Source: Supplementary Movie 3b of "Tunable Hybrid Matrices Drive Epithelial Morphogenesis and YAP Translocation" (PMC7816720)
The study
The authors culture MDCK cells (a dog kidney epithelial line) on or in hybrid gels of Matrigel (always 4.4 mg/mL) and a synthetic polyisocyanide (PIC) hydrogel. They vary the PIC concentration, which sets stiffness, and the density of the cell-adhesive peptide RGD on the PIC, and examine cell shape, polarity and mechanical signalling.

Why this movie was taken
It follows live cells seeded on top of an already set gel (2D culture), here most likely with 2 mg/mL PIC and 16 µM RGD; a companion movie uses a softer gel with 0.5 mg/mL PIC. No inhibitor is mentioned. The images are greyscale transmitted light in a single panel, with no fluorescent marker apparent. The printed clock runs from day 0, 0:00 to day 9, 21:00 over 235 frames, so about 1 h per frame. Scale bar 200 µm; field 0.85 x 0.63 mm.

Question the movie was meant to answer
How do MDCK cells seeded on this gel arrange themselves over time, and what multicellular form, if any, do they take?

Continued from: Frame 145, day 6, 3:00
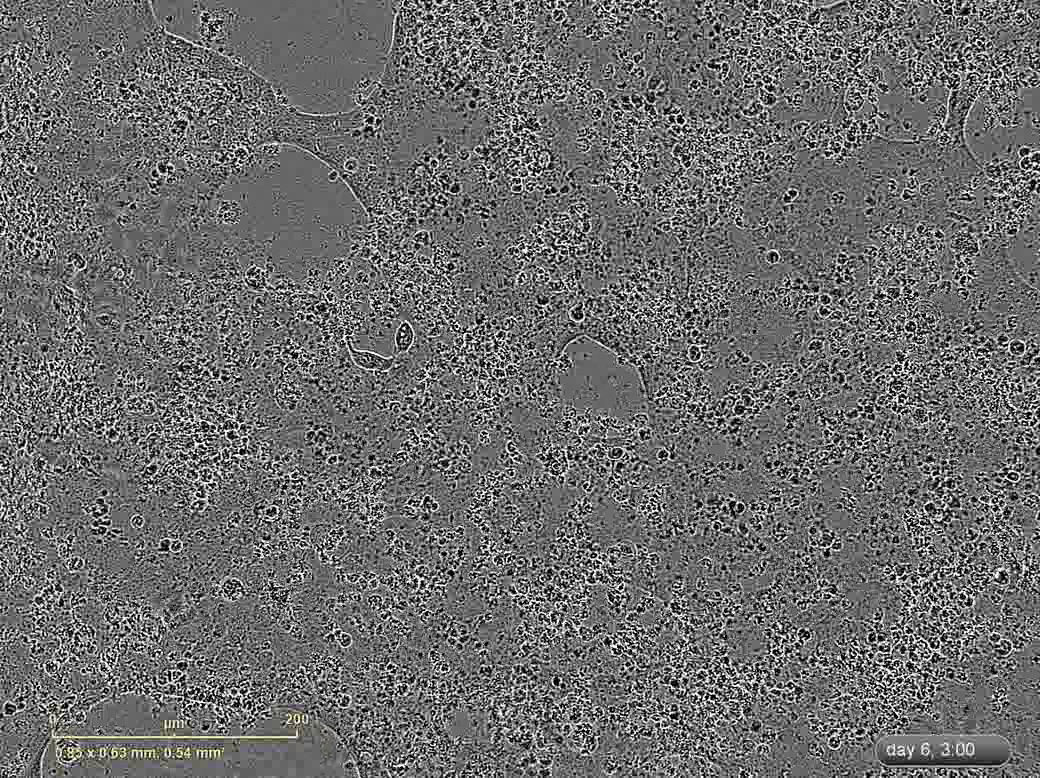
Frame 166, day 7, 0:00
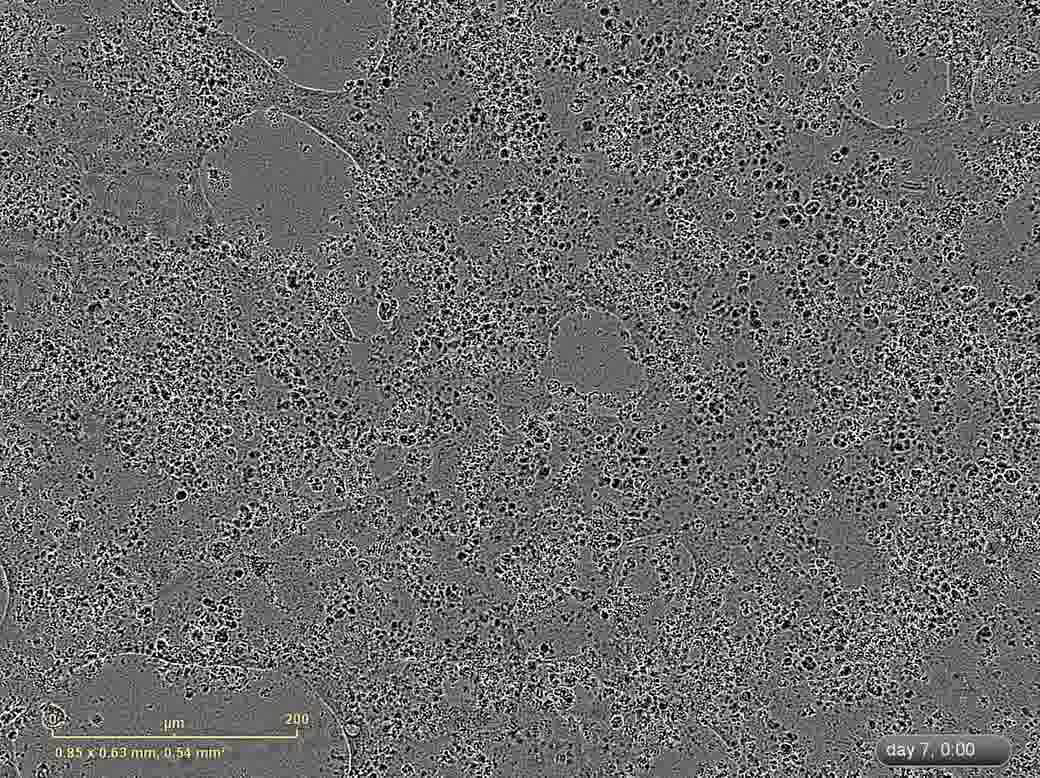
The epithelium is no longer just tearing: its established openings have largely steadied, while cells at smaller ones remodel. The central opening gains little, reaching roughly 75-80 by 70 µm, and its peaked rim rounds up by about day 6, 10:00. Tension is therefore probably shared more evenly around the rim again. The bridge between the paired gaps still holds.

At the small hole beside them, the crescent breaks into rounded bodies by 7:00, and these stretch out again into a single elongated form by about 14:00, along a lengthening smooth space. Rounding followed by respreading suggests living cells that repeatedly lose and regain grip, and it weakens the cyst alternative.

New weak spots still appear. Spindle-like, sharp-edged cells emerge below that hole by about 14:00, and a smooth spot about 25-30 µm across lies nearby at the end. The opening left of the upper-right strand becomes larger and better bordered. Fine arcs also appear in the lower sheet; these may be folds or early detachment. Rounded bodies remain dense, without an identifiable lumen.

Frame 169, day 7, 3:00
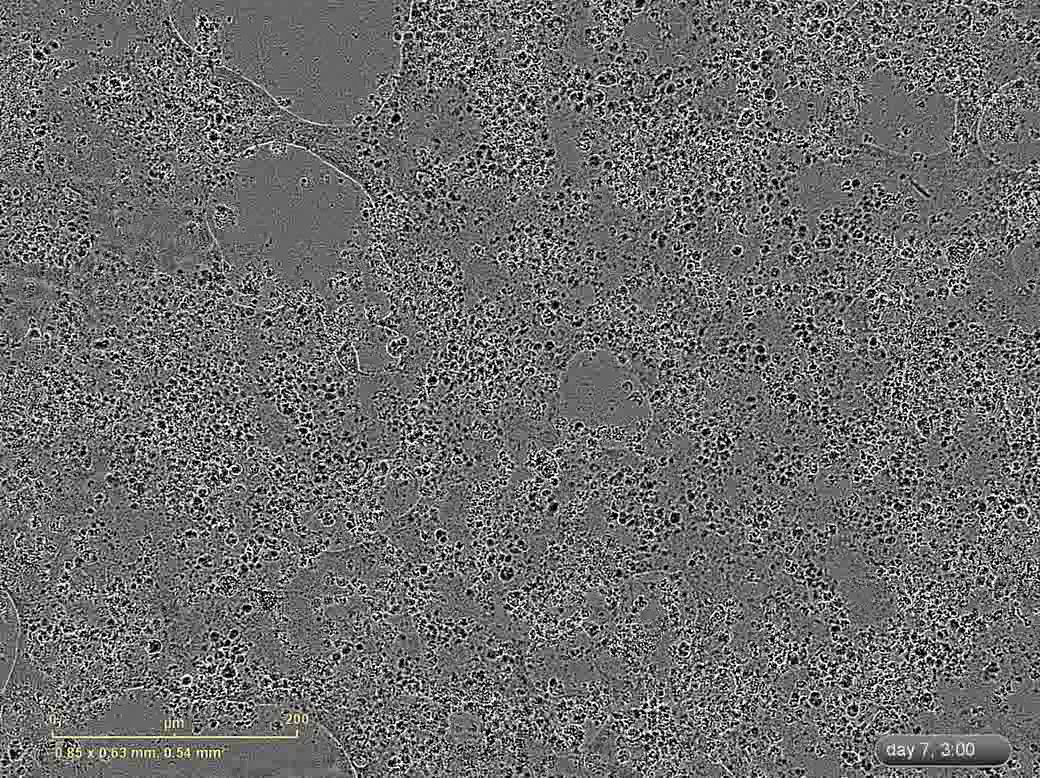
The epithelium holds its form for these three hours, so the openings are neither tearing wider nor healing. After allowing for a whole-view shift of about 30 µm, the paired gaps, their bridge and the central opening, still roughly 70 µm across, keep their size. Contraction at their edges and pull from the sheet are therefore probably near balance again.

The opening right of the upper-right strand is the likeliest exception: its visible margin becomes a fuller, rounder arc, consistent with tension evening out along the edge, although the shift also exposes more of it. The strand survives. The spindle-like cells and the oval body beside the small hole remain.

The fine arcs in the lower sheet fade rather than spread, which weakens my early-detachment reading; folds or focus changes fit better. Rounded bodies stay dense and mostly keep their local arrangement, so they are probably still held by the sheet. No lumen is evident.

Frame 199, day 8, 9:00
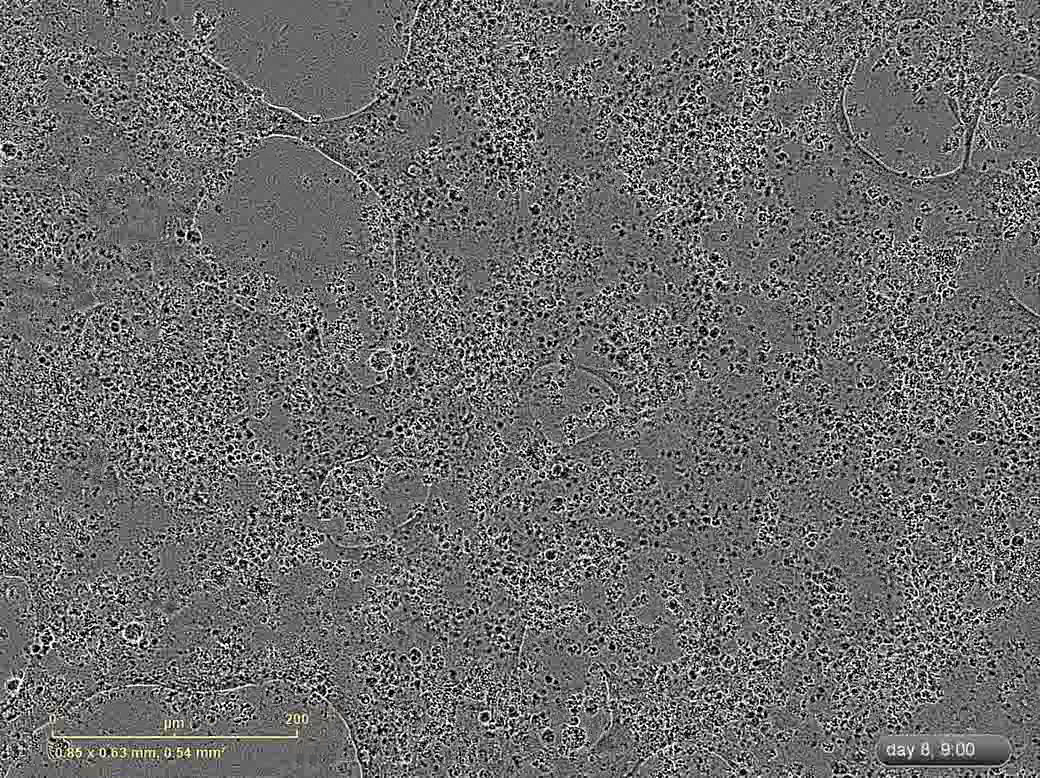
The epithelium resumes remodelling, with established openings widening and new rounded boundaries forming inside the sheet. The lower of the paired gaps broadens from about 130 to 160 µm and its side margin becomes long and taut, yet the bridge survives. The upper-right opening gains a nearly complete smooth rim beside the persistent strand, as expected if tension is shared along cohesive edge cells.

The clear central opening fills with rounded bodies, mostly by day 7, 18:00, while thin arcs appear outside its old border. This is not clearly healing: the sheet edge may have recoiled beneath loose bodies. Similar arcs lower in the sheet grow from about 18:00 into an outline roughly 90 µm across, and others follow. My dismissal of such arcs as folds or focus changes now looks too strong. Retraction fits, although shallow fluid-filled domes could too; no lumen is resolved.

Beside the small hole, the spindle-like cells lose their extended form and round bodies occupy the area, consistent with lost grip.

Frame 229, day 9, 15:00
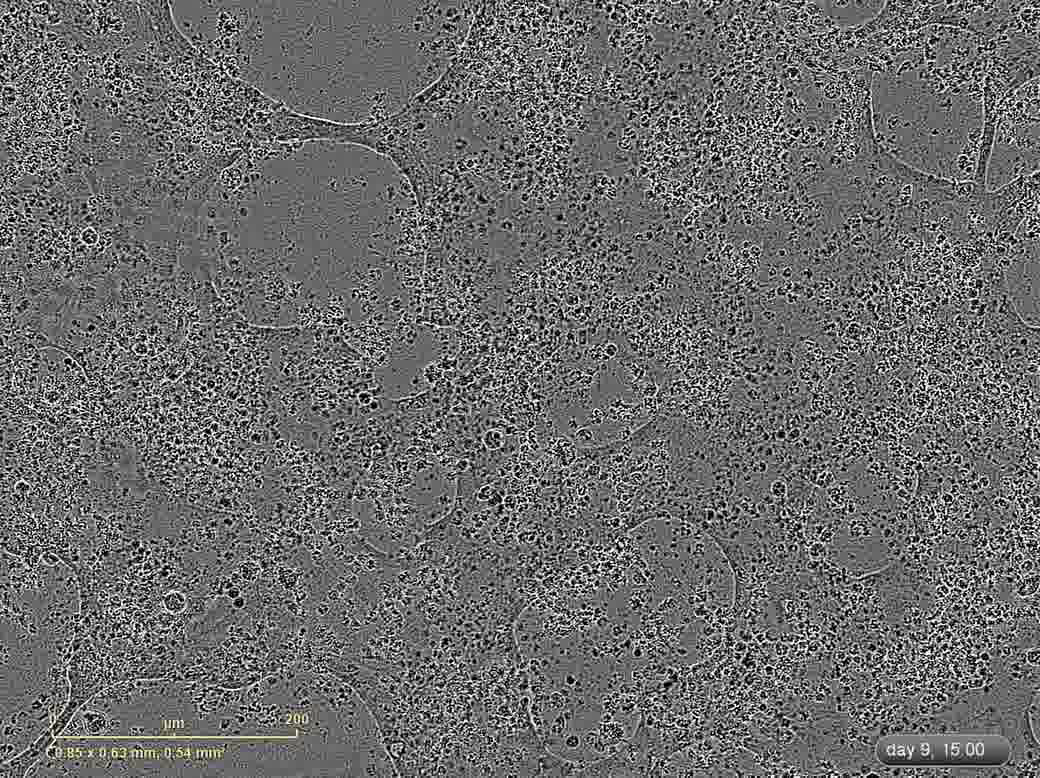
The epithelium is pulling back into thicker bands around rounded openings, and more of the sheet now takes part. The upper of the paired gaps widens from about 175 to 250 µm, mostly by day 9, 0:00. The lower one gains a smooth lower rim, while the bridge between them becomes a compact cord with streaks along its length, as expected if cells align under tension. Similar narrow strands survive near the upper right and now also in the lower-left corner, between two openings.

The faint arcs low in the sheet extend by about day 8, 19:00 into a lobed outline nearly 200 µm across, and another, roughly 90 µm wide, forms to its right. Their resemblance to the established gaps favours retraction over domes, although bodies still inside them obscure whether the gel is bare. Actomyosin tension overcoming gel adhesion probably drives this; cell death or gel contraction could contribute. No lumen is resolved.

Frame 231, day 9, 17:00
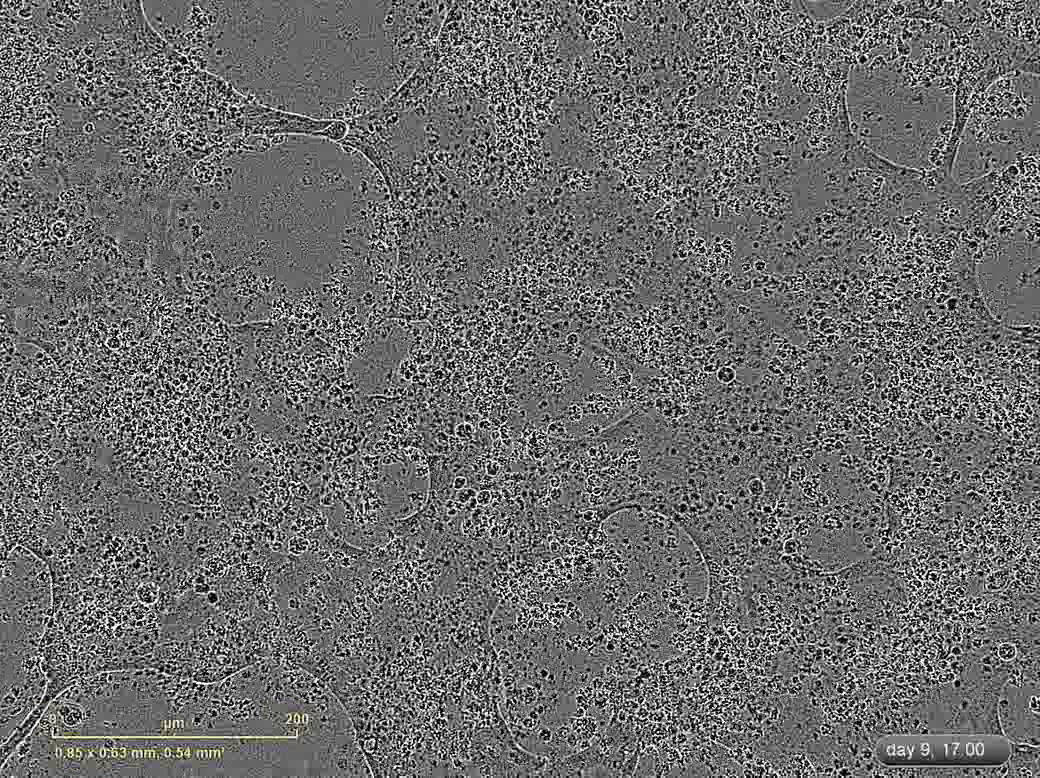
The epithelium holds its network of bands around rounded openings for these two hours, with only local remodelling at the edges. After allowing for a whole-view shift of about 25 µm, the large paired gaps, the lobed opening below and the lower-left openings keep their size, so edge tension and adhesion are probably near balance over this short time.

Left of centre, the small opening roughly 55 µm tall gains a rim that curves over its top by 17:00, and the one above it shows a longer curved upper edge. Cells there are probably linking tension along a shared border, although focus or shifting bodies could expose an existing rim.

The cord between the paired gaps survives, with a bright-rimmed body about 15 µm across newly visible near one end. This could be a cell rounding up or a loose body lodged there; it does not indicate a lumen.

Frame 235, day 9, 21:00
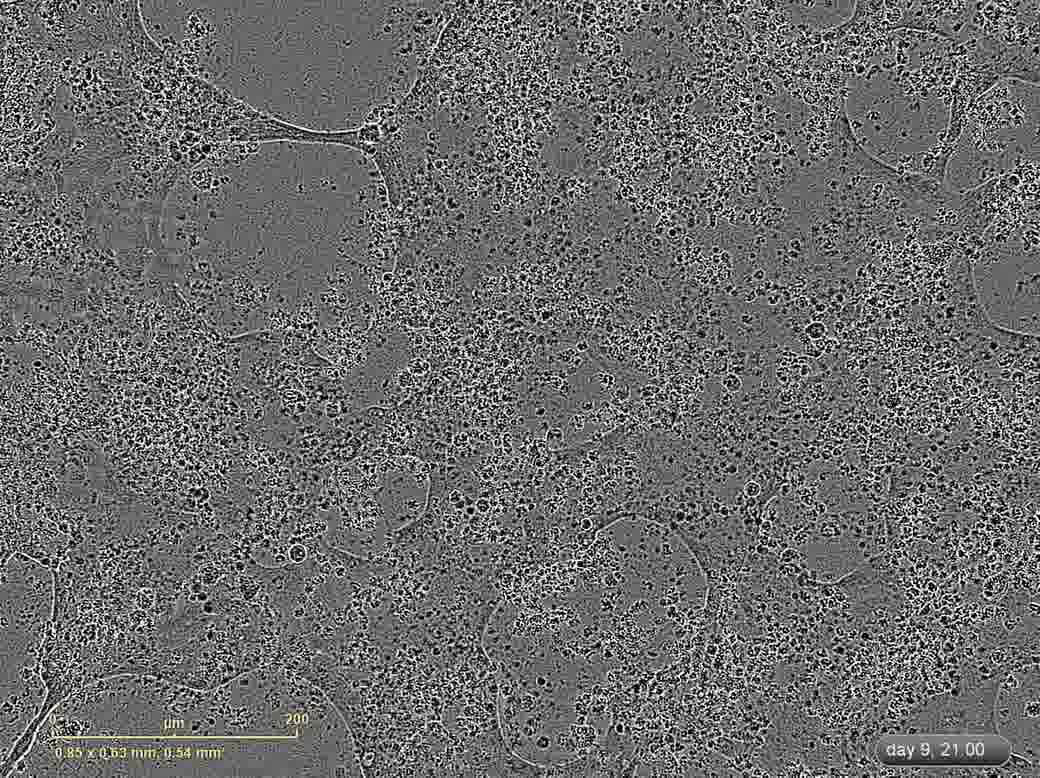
The epithelium's network of bands mostly holds, but the cord between the paired gaps is being stretched, so the near balance I inferred does not extend to this link. Its right-hand anchor moves about 20-25 µm toward the adjoining band over four hours while the neighbouring rims barely move. The cord grows longer, straighter and more evenly thin, roughly 10 µm at its narrowest, yet does not break. Cadherin junctions and aligned actomyosin probably carry this load. The bright body at the anchor travels with it and becomes a lobed cluster about 25 µm across, which favours attached, rounding cells over a loose body.

The left rim of the lower paired gap, visible before only in fragments, becomes a longer faint arc from about 18:00, outside the clear area. The sheet edge probably lies there beneath leftover rounded bodies, though focus could contribute. The lobed opening and the upper-right strand persist.

By the end, the cells have built a sheet and then partly retracted it into a perforated network. No lumen-bearing cyst can be identified.

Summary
MDCK cells balance integrin grip on the gel against cell-cell cohesion and actomyosin tension. At day 0 cohesion dominated: most cells were round singles or lobed clusters, with few spread. Colonies then grew, probably mainly by division, and fused, covering about a quarter of the field by day 1, 8:00 and four fifths by day 2, 15:00. By day 3, 6:00 the central gap had narrowed to about 35 µm, after which closure slowed sharply. From late day 3 through day 4 small rounded bodies accumulated over the sheet, probably extruded, dying or piled-up cells.

The balance tipped locally during day 4. The central gap reached a minimum of about 16-18 µm at around day 4, 6:00-12:00 and then reopened, to about 30 µm early on day 5 and 75-80 µm by day 7. The lower of the paired upper gaps turned at much the same time, growing from about 2,400 to 6,100 µm² between day 4, 12:00 and day 5, 16:00. Smooth-rimmed openings formed near the upper right on day 5. From day 7-8 retraction broadened: the upper gap widened from about 175 to 250 µm, and lobed outlines appeared low in the sheet. Tension overcoming adhesion probably drove this, though cell death or gel contraction could contribute. The cells ended as bands around rounded openings, some still holding rounded bodies.

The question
The movie answers this partly. MDCK cells seeded on this gel first form compact and spreading colonies, then one nearly confluent, sheet-like epithelium, which later retracts into a perforated network. Day 0, 0:00 shows the dispersed start; day 3, 21:00 the broad sheet with a few gaps; day 4, 18:00 the first reopening; day 5, 16:00 and day 7, 3:00 the wider openings; day 9, 21:00 the network. In the companion movie, described as 3D culture on softer 0.5 mg/mL gel, cells stay as separate round bodies that enlarge into clear-centred cysts by about day 10, visible in the same kind of image; no such cysts appear here. Small cysts or domes still cannot be excluded, nor a monolayer told from a multilayer, without depth or polarity markers. The gel's composition is inferred, although the sheet fits the authors' description of part b. The two movies differ in culture mode as well as gel, so they cannot show that stiffness or RGD causes the form.

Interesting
1. The epithelium reopened a nearly closed gap and widened others. This resembles dewetting, in which tissue tension exceeds adhesion. MDCK monolayers confined in Matrigel-lined alginate tubes also reach confluence and then detach by contraction [PMC6398478], and MDCK sheets on soft gels can open holes spontaneously [PMC13469578]. Retraction is fairly certain here; its cause is not. Beads in the gel would separate gel deformation from detachment, and mild, late blebbistatin would test myosin's role.

2. A cell bridge between the upper gaps formed at about day 3, 9:00-10:00 and lasted to the end, becoming a cord about 10 µm at its narrowest. It probably carries tension through aligned actomyosin and cadherin junctions. Its persistence is clear; its load is inferred. Laser cutting with recoil measurement, plus actin and E-cadherin imaging, would test this.

3. Rounded bodies accumulated from late day 3, some hours before the gaps began to reopen around midday on day 4. Crowding triggers extrusion of live epithelial cells in other work [PMC12571905], and extrusion or death might weaken the sheet, but the order in time does not prove cause, and some bodies could be living cells or small cysts. Live caspase and membrane-integrity dyes, nuclear tracking and confocal sections for podocalyxin-lined lumens would distinguish these; blocking apoptosis would test whether death promotes the openings.

